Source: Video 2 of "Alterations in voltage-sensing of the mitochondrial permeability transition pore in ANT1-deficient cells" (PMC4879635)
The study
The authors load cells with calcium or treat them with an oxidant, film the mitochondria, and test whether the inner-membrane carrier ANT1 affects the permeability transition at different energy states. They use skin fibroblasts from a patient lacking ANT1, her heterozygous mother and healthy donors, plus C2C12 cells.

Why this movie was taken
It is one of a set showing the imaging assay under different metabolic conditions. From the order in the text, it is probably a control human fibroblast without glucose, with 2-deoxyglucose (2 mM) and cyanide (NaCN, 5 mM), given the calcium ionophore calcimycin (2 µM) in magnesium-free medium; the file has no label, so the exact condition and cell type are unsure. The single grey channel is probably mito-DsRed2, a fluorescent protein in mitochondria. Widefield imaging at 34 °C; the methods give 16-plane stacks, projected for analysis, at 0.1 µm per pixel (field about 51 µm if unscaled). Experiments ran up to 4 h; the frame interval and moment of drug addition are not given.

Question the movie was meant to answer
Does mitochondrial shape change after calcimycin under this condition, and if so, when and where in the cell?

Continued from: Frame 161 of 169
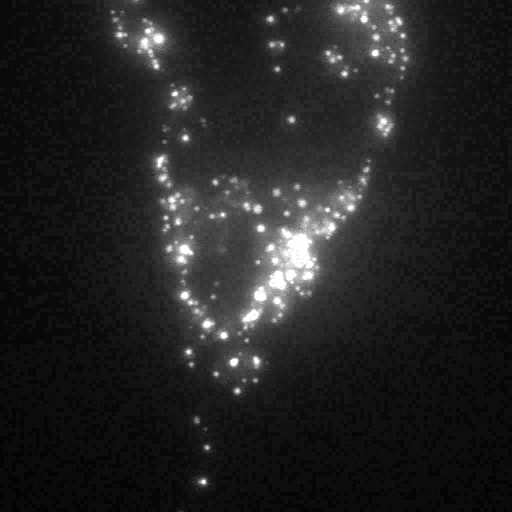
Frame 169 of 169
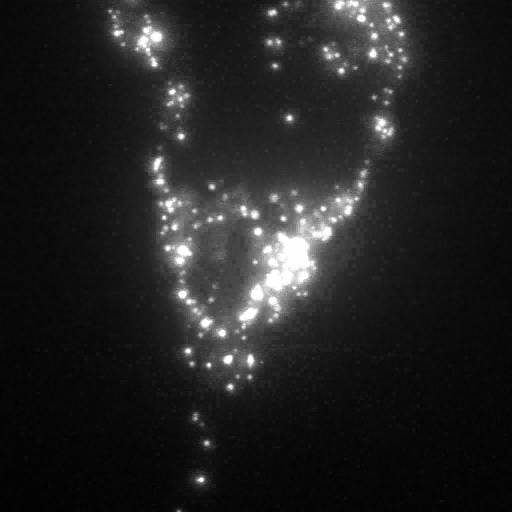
The mitochondria end as they have been since the collapse, separate spheres that hold mito-DsRed2 and neither re-fuse nor re-form tubules, so the injury looks lasting. The cytoplasm still creeps: after pausing around frames 157 to 161, the upper band sinks another half micrometre or so toward the tail, while spheres in the arms stay back or drift the other way. The spheres below the tail base shift sideways as a loose group, and the rosette in the arm above the knot opens slightly. Weakened anchoring, swelling or slow contraction could explain these shifts. The knot's spheres blend together as signal and haze rise, so saturation is likelier than fusion.

Overall, mitochondrial shape changed late. The thin tail tubule beaded from about frame 113, most of the cell rounded between frames 130 and 133, and dense regions rounded visibly later. Matrix calcium reaching a pore-opening threshold is a plausible cause, but without a calcium or potential signal, or a known addition time, calcium-driven pearling and fission remain possible.

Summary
Mitochondria, probably labelled in the matrix by mito-DsRed2, normally stay tubular through fusion, fission and microtubule transport, while the inner membrane keeps solutes out of the matrix. Calcimycin can load the matrix with calcium; in other work, enough calcium opens the permeability transition pore and mitochondria swell and round.

Here the mitochondria remodelled fastest at the start, slowed, and were mostly anchored by about frame 50. Over the first 40 frames the tail base drew about 3 µm toward the cell body, and the tail tubule separated from a curved filament there. From about frame 113 that thin tail tubule beaded. Between frames 130 and 133 tubules almost everywhere became separate spheres, and packed mitochondria in the dense bundle and upper knot rounded visibly later, by about frame 141. From about frame 137 the cytoplasm also reorganised: a clear space opened in the upper arm, the upper band receded toward the tail, and spheres gathered into clusters. No tubules re-formed by frame 169, and most spheres kept their label. Calcium-driven pore opening probably explains the collapse, but neither calcium nor membrane potential was measured. The frame interval is unknown, so these times cannot be converted to minutes. The repeated brightening and broadening of the dense mass, about every 22 frames, is an imaging effect.

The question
The movie clearly shows that mitochondrial shape changes, but only partly answers the question. The earliest change within the field is beading of the tail tubule, about 17 frames before the collapse; whether it began elsewhere first is unknown. Frames 130 to 133 show conversion to spheres in the arms, upper band, sides and tail, so the change is nearly cell-wide. Frames 134 to 141 show later rounding in packed regions, and frame 169 shows that it persists. Two companion movies, whose conditions are also unlabelled, show the same long delay and rapid rounding, at about frames 114 to 124 and 74 to 81, so the type of response repeats but its timing varies; neither is an untreated control. The delay after calcimycin cannot be given. The movie cannot attribute the change to calcimycin or separate a permeability transition from calcium-driven pearling and fission, or from light damage.

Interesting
First, rounding ran from thin, isolated mitochondria to packed ones: the tail beaded first and the dense mass rounded last. A thin tubule may buffer less calcium, or crowding may limit swelling. I am confident of the tail's early beading, less so of the late dense mass, since saturation and haze hide shape. In other work calcium entry can bead mitochondria without the usual fission machinery (PMC13627768), and fibroblast mitochondria with restricted fission bead under strong light (PMC11853634). Unsaturated three-dimensional imaging with a matrix calcium sensor, and a light-only control, would test this.

Second, branch movement had settled about 80 frames before the collapse. ATP for motors may run down well before the inner membrane fails. Movement also settles early in both companion movies, although they collapse at different times, so quieting does not predict the collapse. I am fairly confident of the quieting but not its cause; ATP and potential sensors, with the inhibitors applied separately, would test it.

Third, after the collapse, spheres came to outline a rounded clear space in the upper arm, and a few ended in the formerly dark area between the arms. A bleb, vacuole or swollen cytoplasm could follow loss of volume control and microtubules. The displacement is clear, its cause a guess. Membrane and tubulin labels, osmotic changes, and cyclosporin A, which delays pore opening, would show whether it depends on the mitochondrial change.

